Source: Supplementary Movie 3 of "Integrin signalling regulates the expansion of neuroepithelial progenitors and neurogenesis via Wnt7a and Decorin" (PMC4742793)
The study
The authors electroporate integrin beta-1 constructs into the midbrain (mesencephalon) neuroepithelium of chick embryos at embryonic day 2 and ask how integrin signalling affects neural progenitor cells. Electroporation is mosaic, so targeted cells lie among untargeted ones.

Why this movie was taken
It is part of the live imaging of tissue expressing a constitutively active human integrin beta-1 (CA*β1). Cytoplasmic GFP, shown here in greyscale, marks the electroporated cells and fills the whole cell, including its thin processes; untargeted cells are unlabelled. The midbrain was dissected 24-48 h after electroporation, sectioned, embedded in collagen and imaged at 37 °C on a spinning-disk microscope with a 20x objective. Single panel: apical (ventricular) surface at the bottom, basal side towards the top. One frame every 5 min; no clock or scale bar is seen in the first and last frames. Whether each frame is a projection or a single plane is not stated. The caption mentions yellow arrows and arrowheads added by the authors; none are seen in the first and last frames.

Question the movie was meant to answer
How do CA*β1-expressing cells behave over time in the neuroepithelium, in position, shape, processes and any division?

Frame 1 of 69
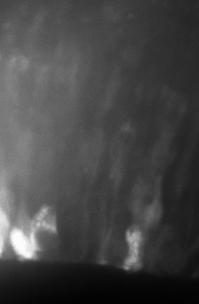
The midbrain neuroepithelium is a pseudostratified sheet in which every progenitor normally spans from the ventricle to the basal lamina. Adherens junctions anchor its apical endfoot, while integrins such as β1 bind laminin and other matrix, best known at the basal side. Its nucleus travels between the two, with DNA replicated basally and mitosis at the ventricle; daughters either re-enter the cycle or detach apically and migrate out as neurons. CA*β1 locks integrin signalling on in scattered cells, so the movie tests whether these cells keep their attachments, divide or leave, and because untargeted neighbours are unlabelled, they show only as gaps.

At the start, the brightest GFP-filled cells sit against the ventricular surface. One plump, oval cell body lies there, consistent with a nucleus at its apical position, perhaps close to mitosis, though cytoplasmic GFP cannot show chromosomes. Beside it, a thin process rises from the apical side and splits into beaded, sheet-like branches that arch over a dark, rounded space, probably an unlabelled cell rounded for division. Whether the process belongs to the oval cell is unclear. Farther along, another cell has a narrow, irregular apical portion reaching the ventricle, and faint radial strands suggest that elongated progenitors, mostly out of focus, cross the wall.

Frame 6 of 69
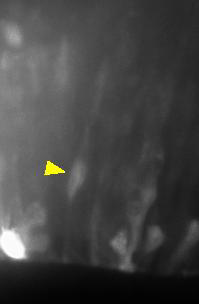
The spindle-shaped progenitor marked by the authors' arrowhead is moving its cell body toward the ventricle, probably the apical phase of interkinetic nuclear migration. Over 25 min it emerges from the blur and descends steadily, while the ventricular surface stays level. It tapers into a thin process at both ends, so it appears bipolar although neither attachment can be followed. In other neuroepithelia this G2 movement uses dynein on microtubules or actomyosin; an active β1 integrin evidently does not prevent it here.

The bright oval cell stays at the ventricle and looks somewhat plumper but has not divided, so mitosis remains unproven. Beside it, the branched sheet dims and faint GFP enters the formerly dark space, weakening my idea of a rounded unlabelled cell there. Farther along, a slender process and a small cell body now converge on the apical endfoot, near another separate body. A focal shift probably revealed these, so I would not call it division.

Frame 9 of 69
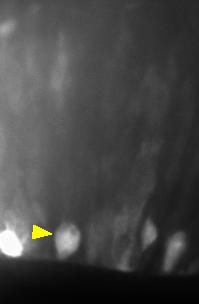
The marked progenitor completes its apical migration and rounds up at the ventricle, probably to enter mitosis. A thin process ending in a small bright endfoot appears below the cell body first, so the cell is anchored apically, a point I could not settle earlier. The body then flows down this process as a long, narrow column and, within a single 5 min interval, becomes a plump, brighter, teardrop-like cell still tapering to the surface. In other epithelia, such rounding comes from cortical actomyosin tension and osmotic swelling. Chromosomes are not visible, so mitosis remains an inference.

The basal process, thick and visibly foreshortened just before rounding, then disappears. Its cytoplasm may have drained into the body, leaving a thread too thin to see, as in other dividing progenitors; true retraction or loss of focus is also possible.

The neighbouring bright oval cell still has not divided after 40 min, making mitosis there less likely. The cell at the far side becomes a compact club near the ventricle, perhaps descending too.

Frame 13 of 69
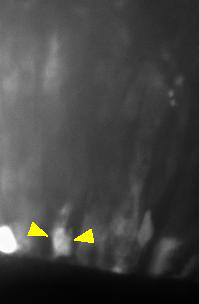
The marked progenitor has probably just divided at the ventricle. It becomes an almost perfect sphere against the apical surface, holds that shape for at least 5 min, then narrows and sends a peak basally. Five minutes later a slimmer, dimmer body lies beside a fainter one, and the authors now use two arrowheads, presumably for two daughters. No cleavage furrow is visible; the daughters may partly overlap in depth, which could also explain the apparent loss of volume and GFP. About 15-20 min of rounding fits mitosis in other vertebrate neuroepithelia, so active β1 integrin seems compatible with apical division here.

A basal process with a small swelling now rises from the body, favouring my earlier idea that the process thinned rather than retracted, although regrowth is possible.

The bright oval neighbour remains undivided after an hour. More basally, a small GFP-positive body gives way to several dots, perhaps cell fragments or varicosities on a process.

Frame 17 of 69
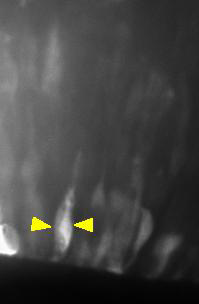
The presumed daughters are leaving their rounded state and becoming elongated neuroepithelial cells again, probably in early G1. Five minutes after the last note, a brighter and a dimmer profile overlap near the ventricle, supporting division; they then merge into a narrow column, and by the end two profiles are again discernible within one spindle. The pair has stretched basally within about 10 min, while a tapered foot still reaches the ventricular surface. At least one cell therefore appears to keep apical contact, though I cannot assign the foot to a particular daughter. GFP recovers, so its earlier dimming probably reflected depth rather than lost cytoplasm.

A fine basal thread becomes visible above the column and looks longer by the end, consistent with cytoplasm refilling an inherited process, or with new outgrowth. Neither daughter has clearly detached or moved away.

Farther along, another cell swells into a half-moon-shaped body with a thin apical tail, perhaps approaching mitosis. The basal dots vanish, making stable varicosities less likely.

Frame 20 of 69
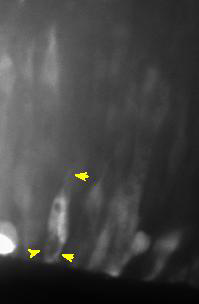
Both presumed daughters now appear to remain attached at the ventricle as their cell bodies move basally, probably beginning the G1 return of interkinetic nuclear migration. The brighter and dimmer profiles stay side by side, and the tissue between them and the surface thins over 15 min, first to one curved stalk, then to two faint strands flanking a dark gap. The authors mark both strands, which favours one apical process per daughter, although a single cell's foot splitting around an unlabelled neighbour could look similar. This fits active β1 integrin allowing both daughters to stay in the epithelium, but does not establish their fate.

A basal process also persists, broadening and then fading without visibly detaching; its owner is unclear. The small dark spot in the body excludes GFP and may be a vacuole.

Farther along, the half-moon-shaped cell shifts apically and becomes nearly spherical, still short of the surface. Premitotic rounding is possible, but so is rounding from stress.

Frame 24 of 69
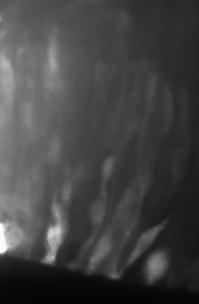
The presumed daughters have stopped moving basally but stay anchored at the ventricle. Their shared body even sits slightly closer to the surface after 20 min, so the G1 return is probably paused. The two apical strands give way to one stalk with a broad, bright foot. The processes may now overlap, so two apical attachments remain unproven. Basally, a brighter and a dimmer peak separate around a dark cleft, suggesting that each daughter has its own basal extension. The dark spot I called a vacuole adjoins this cleft and could instead be a gap between the cells.

Farther along, the nearly spherical cell stretches within 10 min into a slender spindle running from a bright apical endfoot to a fine basal tip, with no visible division, so its rounding was probably not premitotic. The club-shaped cell beyond it descends and rounds near the ventricle, perhaps approaching mitosis. Between these and the daughters, two swellings become visible along one thin process, either a cell body and a varicosity or two overlapping cells.

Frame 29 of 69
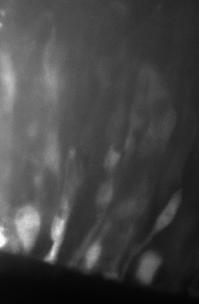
Cell bodies are travelling both ways along anchored processes, so interkinetic movement appears to continue. The spindle-shaped cell climbs basally, quickly for 10 min and then more slowly, paying out a thin process still traceable to its ventricular foot. It keeps about the same size and total GFP as before it rounded, and no sister has appeared beside it, so that rounding still looks unrelated to division. More likely the body was squeezed apically and then released, or was turning round on its process.

The presumed daughters barely move basally, but the tissue below them narrows into one smooth stalk with the body perched above. Attachment of at least one cell is therefore secure, but two separate stalks are not seen.

The former club-shaped cell holds a sphere at the ventricle for about 10 min, then becomes taller and box-like. This suits mitosis or its exit, though no furrow shows. Beside the daughters, a large teardrop-shaped cell appears within 5 min, tapering to the surface much as the marked progenitor did before rounding; it probably descended, but entry into focus is possible.

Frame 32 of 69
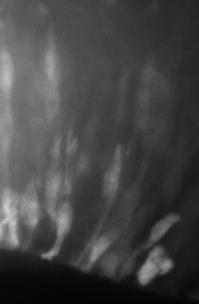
The large teardrop-shaped cell beside the marked daughters divides at the ventricle, giving the movie's clearest cytokinesis so far. It becomes a sphere within 5 min, and 5 min later two bodies lie side by side along the surface with a cleft between them, so the cleavage plane is roughly perpendicular to the ventricle. By the next frame one probable daughter has risen basally on a thin tail; its sister is hard to separate from a bright neighbour. Active β1 integrin therefore does not block apical division, and planar cleavage could let both daughters inherit apical membrane.

The marked pair keeps its stalk and foot. Arrowheads now flank fine basal processes, perhaps one per daughter. A second body beside them descends steadily, so it is more likely an arriving progenitor than a separating daughter.

Farther along, the two swellings merge into one anchored spindle, favouring a single cell. The box-like cell becomes lobed, suggesting separating daughters or blebbing, while the climbing spindle slips slightly back.

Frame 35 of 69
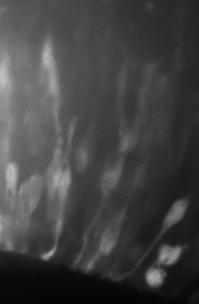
The box-like cell at the far side divides at the ventricle. Its lobed body pinches at a furrow into two parts of similar size, a smooth sphere against the surface and a more angular body basal to it, still joined by a fine thread. About 45 min passes from rounding to separation. The two lie along an oblique, largely apicobasal line rather than side by side along the surface, so this cleavage looks less planar than its neighbour's, unless a daughter swivelled afterwards. Whether the more basal body inherits apical membrane is not visible. Dark spots and a ragged outline leave some stress possible.

Most other cell bodies near the ventricle move basally on apical processes that stay attached, as expected for the G1 return with active β1 integrin. The climbing spindle recovers from its slip and rises over 10 min, drawing its process into a long, curved thread still joined to the surface. Near the marked pair, one daughter of the clear division also climbs; a narrow oval body rising next to it may be its sister or the long-resident bright cell.

The marked pair's stalk lengthens with its foot in place. The neighbouring body stops descending and settles level with it above that stalk; its approach from basal tissue still favours an arriving progenitor. Two swellings again occupy the middle spindle's path, so two overlapping cells are once more possible.

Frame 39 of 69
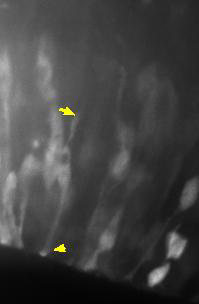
The marked pair keeps its apical attachment while remodelling the basal side, so anchorage and process extension continue together in probable G1. Its curved apical stalk straightens and its foot shrinks to a small bright point, suggesting less slack or spreading at the surface rather than detachment. On the basal process, a small swelling shows first at the tip and then nearer the body; this may be cytoplasm moving along the process, or varicosities changing focus. Two apical tapers are now visible, but only one continues as a stalk to the ventricle.

Beside them, one likely daughter of the clear division climbs as its broad base thins into an anchored stalk. The far spindle rises more slowly, its thread fading but still traceable almost to the surface.

The two bodies beyond it survive and reshape: the sphere becomes pointed at both ends, while the angular cell extends a basal spike. This favours daughters leaving mitosis over death, although the angular cell shows no apical process.

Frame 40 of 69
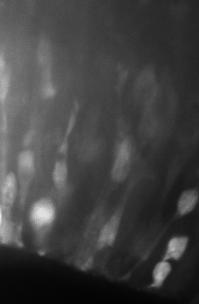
A progenitor has probably rounded for mitosis beside the marked pair: a large, bright sphere now sits above the ventricle on a broad taper aimed at the pair's bright endfoot. The broad body beside the pair has vanished over the same 5 min, so it probably descended to become this sphere, much as the marked progenitor dropped and rounded quickly. Cells farther along shift no more than usual, so this is a local cell movement rather than a break in recording or refocusing of the whole slice, although a different cell entering focus cannot be excluded. A second division of a marked daughter is unlikely about 2 h after the first.

The dark spot persists above one slim body, whose basal process now looks thicker and longer. Its apical stalk fades before the ventricle. The stalk had been traced down to that endfoot, so the pair and the sphere may be attached at almost the same place; detachment is unproven.

Farther along, the likely sisters stay joined by a thin bridge. The lower one now has a short apical tail, while the far spindle's thread remains traceable to the surface.

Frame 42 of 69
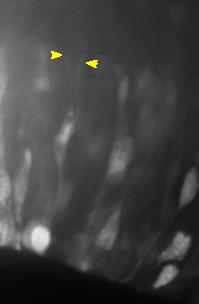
The rounded progenitor completes its descent and has probably divided at the ventricle. Within 5 min it settles over the small bright endfoot as a full sphere, so it attaches at or beside that foot, which a continuous stalk had earlier joined to the marked pair; two attachments this close cannot be told apart. Five minutes later a smaller, brighter body sits at the surface with a dimmer rounded one pressed beside it, plausibly two daughters lying partly at different depths. No furrow shows, so an overlapping neighbour remains possible.

The marked pair resumes basal movement. Its cytoplasm first occupies two swellings, then gathers into a higher body, now more than half-way across the wall, trailing a thin apical stalk that is lost before the surface. This could be one cell body squeezing basally or two sisters overlapping. The dark spot rises with them, favouring a vacuole over a fixed gap. Arrowheads flank two very faint basal threads, which run toward the level where the labelled tissue ends, supporting one process per daughter.

Farther along, the likely sisters lose their visible bridge, consistent with abscission, and the angular one now points a short projection apically. The far spindle keeps its thread to the ventricle.

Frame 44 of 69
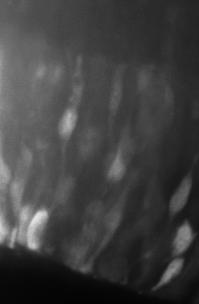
The probable daughters at the ventricle are leaving mitosis and re-elongating, with feet still at the surface. Within 10 min the bright one changes from a near-sphere to an oval and then a tall, curved column, while its dimmer neighbour becomes a distinct, slender body; this strengthens the case for division and resembles the marked pair's earlier recovery.

The marked pair's body rounds up into an oval and edges basally as GFP fills a thick, beaded basal process, probably cytoplasm moving into it. Two basal threads appear briefly and reach the line where labelled processes end, presumably the basal surface, so the pair probably spans to the basal side and may have one process per daughter; the lamina itself is unlabelled. A thin stalk runs apically past a dim swelling toward the bright daughter, but could instead be that daughter's own basal process.

Between these and the far cells, a body stretches into a spindle ending on an apical foot. The far spindle slips apically as its thread kinks, suggesting slack, then fades from view; detachment is unproven. Of the likely sisters below it, the upper smooths into an oval and rises, while the lower tapers toward the ventricle, as expected after mitosis.

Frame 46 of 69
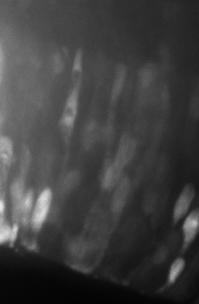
The probable daughter at the ventricle starts its basal return without letting go of the surface. Its tall column first gathers into a high teardrop on a thin, bowed apical process, then within 5 min becomes a straighter oval, farther basal, above a dim stalk reaching the surface. The bow curves around a dark space, perhaps an unlabelled cell that then shifts or changes shape. Its dimmer neighbour also narrows and rises slightly. Both fit G1 movement with adhesion retained under active β1 integrin.

The marked pair barely moves basally, but its oval and thick basal process become two swellings separated by a constriction, each holding a dark, GFP-excluding spot. That weakens my single-vacuole reading and favours two overlapping daughters, although one cell could hold two vacuoles. The basal tip is again forked, while the apical stalk lengthens, then fades before the surface.

Farther along, the spindle rooted on the apical foot also climbs. In the far cluster, the middle body rises and gains an apical tail, while the lowest draws its cytoplasm above a thin foot.

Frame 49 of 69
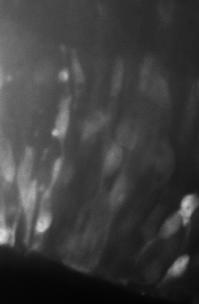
The marked pair now separates into two bodies, strengthening the case for two daughters. The constriction deepens over 10 min, then the upper swelling lies dimmer and beside the basal end of the lower one. The lower body keeps a thin apical stalk, but this meets a swelling on the basal process of the bright ventricular daughter, so which cell owns the strand is unclear. Small bright beads appear at both ends of the lower body, probably varicosities or blebs; early cell damage is possible.

The ventricular daughter extends that basal process within 5 min. Its cytoplasm then splits between the process swelling and a small sphere near the surface, so its basal return has stalled. Its neighbour swells briefly, then overlaps another cell as a tall spindle with a long apical process; no division shows.

In the far cluster, two bodies pass each other: the brighter climbs basally while the dimmer slides apically on a long process aimed at the ventricle. The lowest keeps its thin foot. Cells thus still change position independently while most visible apical processes persist.

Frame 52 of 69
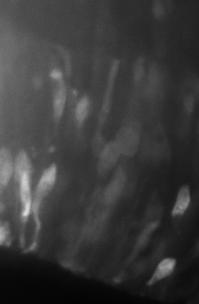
The ventricular daughter resumes its basal return while remaining anchored. Within 5 min its small apical sphere merges into a column capped by a bright basal swelling. The column then gathers into a higher body, leaving a thin, bent apical process down to the surface. The stall was therefore brief, and basal flow of cytoplasm fits better than detachment. Its neighbour becomes a compact spindle on a second apical strand, and the two strands meet the ventricle close together, as expected if sisters each keep an attachment.

The marked cell's lower body also climbs, losing its apical bead and visible stalk; only an isolated dot remains below. Detachment is possible, but so is thinning or defocus. The dim upper profile narrows into a curved basal strand as a separate oval brightens beside the pair, so my two-body separation looks less secure.

In the far cluster, the dimmer cell slides apically on its anchored process; the brighter one loses its visible apical tail.

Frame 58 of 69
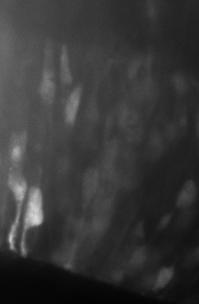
The two probable ventricular sisters each keep their own apical process, and their cell bodies end up moving in opposite directions, so G1 movement is not a steady basal climb here. The bowed strands straighten within 10 min and separate into two parallel stalks with distinct bright feet, strengthening my reading of two attachments. One stalk carries a swelling that slips apically, probably cytoplasm moving along it. In the last 5 min that cell stretches basally into two swellings, while its sister's tapered body drops toward the surface and becomes short, bright and blunt above a thin stalk. Pressure from unlabelled neighbours could push it there; a second mitosis only about 80 min after the presumed division is unlikely.

The marked cell's upper strand fills into a slender spindle beside the other body, each extending basally, restoring support for two daughters. Clear apical stalks are still missing. The far cells dim together, suggesting defocus, though the lowest briefly shows a longer apical tail.

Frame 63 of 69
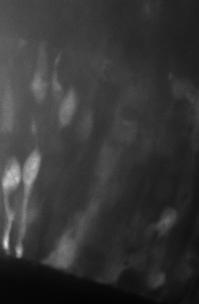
The two probable ventricular sisters remain anchored as their cell bodies again move in opposite directions, so nuclear position can shift without loss of attachment under active β1 integrin. The blunt sister climbs steadily over 25 min: it sharpens basally, becomes a spindle and leaves a long, straight apical stalk, with a thin, beaded basal process above. It neither rounds nor divides, further weakening a second mitosis. The other sister first gathers its two swellings into one high body, then slides apically along its stalk until the two sit level. Separate bright endfeet persist throughout, making two retained apical attachments quite secure. Small dark spots come and go in the second body, perhaps vacuoles.

Beside them, a dim, broad cell descends and settles against the ventricle with a long basal trail, probably another apical migration, although it is out of focus.

The marked pair holds its level; its upper spindle thins to a wavy strand above a small swelling, perhaps cytoplasm pooling apically. In the far cluster, the upper cell slips apically.

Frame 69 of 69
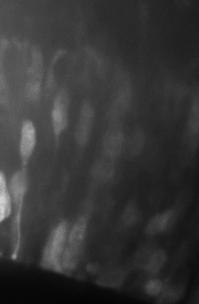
The broad cell that had just settled at the ventricle divides, confirming its descent as a premitotic apical migration. It rounds into a sphere within 5 min, then widens along the surface, and a cleft opens perpendicular to the ventricle. By the end, two columnar daughters stand side by side, both reaching the surface. This planar division could share the apical membrane and junctions between them, again compatible with active β1 integrin. The thin oblique basal process remains visible through rounding and seems to join one daughter; the other raises its own basal peak, perhaps a new process.

Of the earlier ventricular sisters, one climbs as its stalk thins and its foot shrinks to a point. A dim cell slides across that stalk, so the strand's owner is finally uncertain. The other sister's body slides apically, opposite to its sister, as its foot and part of its body pass out of view.

The marked pair stays close beneath the basal surface and dims, with one curved strand bending along that edge; no apical stalk is visible, so its apical attachment remains unresolved. The separate oval lying apical to the pair rounds briefly, does not divide, then regains an apical taper that fades before the ventricle. Its link to the pair is unproven. Across the movie, retained apical contact is clearest in the cells nearest the ventricle.

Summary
Neuroepithelial progenitors hold onto the ventricular surface while their cell bodies shuttle along thin processes, dividing apically and then re-elongating. Here, CA*β1 cells went through much of this cycle over 340 min. The marked progenitor reached the ventricle and rounded by about 40 min, then probably divided near 60 min. By 95 min its presumed daughters had elongated basally above two faint apical strands. They later climbed past the middle of the wall by about 205 min and stayed near the basal surface, while their apical attachment became untraceable.

A neighbour divided with a visible cleft at about 150 min. A cell at the far side rounded by about 120 min, pinched obliquely and was two bodies by about 170 min. A progenitor beside the marked pair probably divided near 205 min; its probable daughters re-elongated on separate stalks with distinct feet by 285 min, their bodies moving in opposite directions. A last cell settled at the ventricle by about 310 min, rounded and split into two columnar daughters by 340 min. In the far cluster, bodies also rose, slid back and passed one another.

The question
Partly answered. CA*β1 cells migrate apically, round, divide at the ventricle and re-elongate, often with an apical process retained. Division is clearest in frames 31-32, 31-35 (far side) and 63-69, inferred in 9-13 and 40-42. The marked pair's anchorage shows in frames 20-39, with two strands at 20 but one stalk at 39; in 46 the apical stalk fades before the surface. Two apical attachments are most convincing in the sisters of frames 58-63. The pair's basal threads reach the edge of labelled tissue in frames 42-46, though the basal lamina is unlabelled. The study's wild-type β1 movie shows a similar descent, rounding for roughly 20-40 min, apical division and basal return, so nothing here is plainly peculiar to active β1. In another CA*β1 movie a cell divides well away from the ventricle, which is not seen here. Without matched counts, chromosomes or fate markers, this movie cannot show what active β1 integrin changed, or whether daughters remained progenitors.

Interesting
Probable sisters moved oppositely while anchored (frames 52-63). In zebrafish retina, nuclear movement away from mitosis is largely random [PMC2791877], so neighbour crowding or chance could suffice. I am fairly confident of the movement, not the cause. Label all membranes and nuclei, add a cell-cycle reporter, and compare with control GFP cells.

Cytoplasmic swellings passed along processes, and basal processes faded at rounding and later returned (frames 9-20, 42-52). Sisters may inherit or split a thinned process, or regrow it: human neuroepithelial cells retract theirs at mitosis and both daughters grow new ones [PMC5290330]. I am moderately sure of the flow, unsure of inheritance. Membrane label with fast z-stacks, or photoconversion of the process before mitosis, would distinguish these.

Dark, GFP-excluding spots appeared in presumed post-mitotic cells, rising with the marked pair (frames 20-46). They could be vacuoles, endosomes, early stress or gaps between overlapping cells. A similar spot sits in the marked cell of the wild-type β1 movie before it divides, so it is probably not specific to active integrin or to mitosis. Test with membrane, endolysosomal and death markers, comparing control GFP cells and lower illumination.

